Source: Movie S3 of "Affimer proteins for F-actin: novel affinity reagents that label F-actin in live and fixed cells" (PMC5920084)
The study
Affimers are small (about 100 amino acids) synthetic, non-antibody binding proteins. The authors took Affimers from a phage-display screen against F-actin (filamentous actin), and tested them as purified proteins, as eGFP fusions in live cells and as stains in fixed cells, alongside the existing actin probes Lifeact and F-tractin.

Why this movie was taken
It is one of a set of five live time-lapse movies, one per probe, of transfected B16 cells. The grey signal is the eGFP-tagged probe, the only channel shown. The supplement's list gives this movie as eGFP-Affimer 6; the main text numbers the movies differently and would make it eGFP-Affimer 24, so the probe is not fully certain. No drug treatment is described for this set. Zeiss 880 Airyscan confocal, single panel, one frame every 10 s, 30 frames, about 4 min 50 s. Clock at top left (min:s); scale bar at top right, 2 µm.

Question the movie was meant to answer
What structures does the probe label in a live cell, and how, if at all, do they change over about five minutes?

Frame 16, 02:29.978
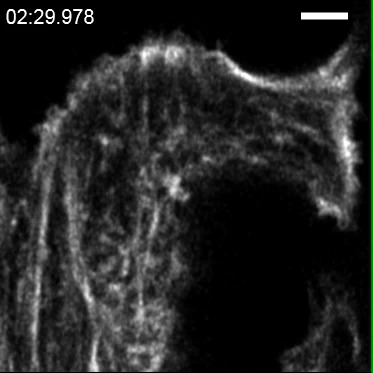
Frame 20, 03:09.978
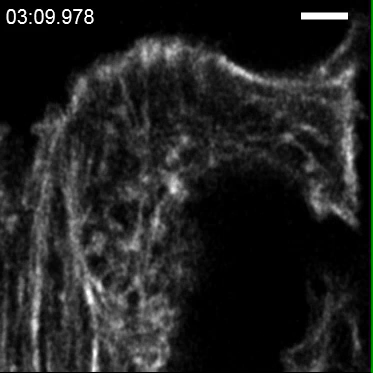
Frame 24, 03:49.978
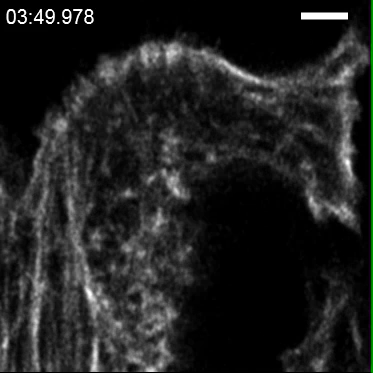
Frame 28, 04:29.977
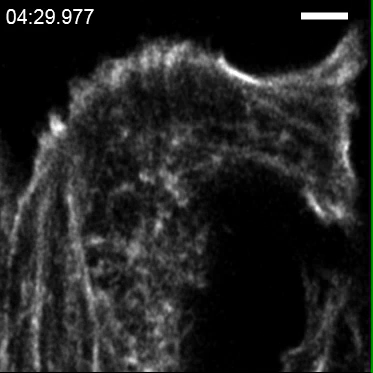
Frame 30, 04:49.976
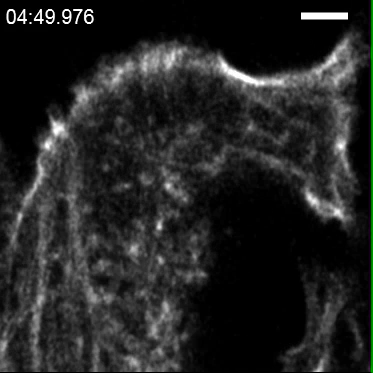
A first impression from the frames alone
A new concave margin cable forms from a stationary focus at the shoulder while the outer flank bundle weakens. Seen: from about 03:40 a compact spot brightens at the shoulder. From about 04:00 a line becomes visible running from it down the outer flank, and by 04:30-04:50 it is a sharp, bright, slightly concave margin. The adjacent outer flank bundle loses contrast near the shoulder, and the hazy signal that lay outside the flank early on is largely gone. Established: concave edges in adherent cells usually span adhesion sites and carry contractile actin. Inference: a new pinning site may form at the shoulder, the flank membrane retracts and becomes taut below it, and tension passes from an internal bundle to an edge cable. The geometry is new, not only the brightness, so this is stronger than the repeated edge-bright/bundle-dim cycle, although drift in focus could exaggerate it.

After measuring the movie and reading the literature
A retracting cell flank gains a bright edge
In one cell, over the last minute of the movie, a flank draws in by up to about half a micrometre and its edge becomes a sharp bright line of labelled actin; this looks like ordinary edge tightening, made brighter by a movie-wide change in focus or cell height.

This is one event in one cell. The tests that would settle its cause, a z-stack, membrane and adhesion markers and a laser cut, cannot be run on this movie.

The first reader saw a bright spot at the shoulder, a new concave line down the flank and a fading neighbouring bundle. The line is real. Its contrast stays below 18 grey levels in frames 2-22 and reaches 46 by frame 30. Between frames 25 and 30 it moves inward by 0.2 to 0.5 µm while its foot stays put, and image drift is far too small to explain that. The faint signal outside it nearly halves.

Focus is the main worry, and some evidence favours it. Other edges brighten in step (r 0.97), and relative to the top edge the line hardly gains over frames 22-30. Much of the brightness change could therefore be global. Against focus as the whole cause, earlier frames with the closest focus proxies have contrast of only 7-15 at this margin, and a five-proxy fit predicts 16-19 where 24-46 is seen. These proxies come from the image itself, so the point stays open.

Two parts of the first account fail. The corner was nearly as bright at frames 9-13 and already ended the outer bundle. The bundle's main loss came at frames 16-20, before the line, and its lower part was then level. Transfer of tension is not supported, and tension and adhesion are untested.

The simplest reading is that a thin skirt grew about 0.3 µm beyond the bundle during frames 10-18, then drew in and straightened, with labelled actin gathering at its rim. The movement is seen; gathering, pinning and tension are inferred. The probe avoids dynamic ruffles, so the early skirt may have been under-labelled.

One of five other movies shows something comparable. In the Affimer 14 movie the edge line is lost as the edge retracts (contrast 65-86 to 16-21) and returns (31-46) as the margin becomes smooth. Lifeact and Affimer 24 movies show none by eye.

The paper's Fig. 6 displays the line at 290 s without comment, its arrows marking interior filaments. Fig. 9 shows a concave edge line in both Affimer 6 and mCherry-actin. The nearest opened paper describes actin cables at concave fronts of epithelial colonies; another describes actin condensing on retraction. What remains new is the timing in a single flank. The case is ordinary, and useful mainly as a caution about focus in these movies.

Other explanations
1. Focus or cell-height change reveals a margin already present: 0.20. For: r 0.97 with other edges, margin/top ratio nearly flat at f22-30, sharpness falling; a smooth focus-like swing in this movie and S5, although <2 cycles. Against: no such line in focus-matched frames, and inward movement that is not uniform along the edge. A tilted edge seen at changing height could mimic some of this movement, so it is not excluded.

2. Tension handed from the outer bundle to a new edge cable (first reader): 0.05. Against: the bundle's main loss is at f16-20, before the line, and its lower part is then flat. For: only the small extra loss near the shoulder. Tension is not measured.

3. Probe selectivity as main cause: 0.06. Affimer 6 avoids dynamic ruffles (Fig. 9), so a rim may have existed unlabelled. Explains the faint skirt, not the movement. In Fig. 9 mCherry-actin also marks the concave edge, so such lines are actin rather than probe alone.

4. A ruffle or filopodium folding down onto the edge: 0.03. Small spikes lie outside the shoulder at f17-23; none was followed into the line.

5. Drift, splice, saturation: 0.01.

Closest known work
Nearest opened: PMC10482382. Actin cables assemble at concave fronts, reinforced by line tension. Same: concave edge with an actin line. Differs: MDCK colonies, much larger scale, front rather than flank. Left as new here: only timing in one B16 flank, with no mechanism.

Others opened
- PMC4766498: on fibroblast retraction the lamellipodium is lost and the radial stress-fibre network condenses. Same: actin condenses on retraction. Differs: induced by PDGF or Rho-kinase inhibitor washout; radial fibres.
- PMC2910478: filopodia and lamellipodial retraction, link to contractile arcs. Differs: lateral filopodia moving inward.
- PMC4484447: peripheral actin bundles and protrusion-retraction waves in PC3 cells. Differs: synaptopodin-2, centripetal flow.
- PMC3718327: stress-fibre review; background.

Abstract only: PMC7877910, stress fibres from cortex, mostly under the nucleus; PMC4714978, arc fusion.
Arc-shaped edges between adhesions are established knowledge; a check did not retrieve the classic papers.

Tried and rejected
- Threshold edge position: unreliable below row 185; replaced by ridge tracking after a crash. Path positions before f23 are not trusted at lower rows, where there is no real line.
- First spot window missed the spot; corrected in a check.
- First S4 edge measure failed to register a cable visible by eye at f9, so it was discarded; the column-wise measure registers it.
- Bundle splaying: width 4.3-5.7 px, integrated signal noisy; not claimed.
- Shared periodic focus cycle across movies: periods 130-390 s, correlations -0.29 to 0.66; not supported.
- "Line absent earlier" is a null, but the same measure gives 46 at f30.

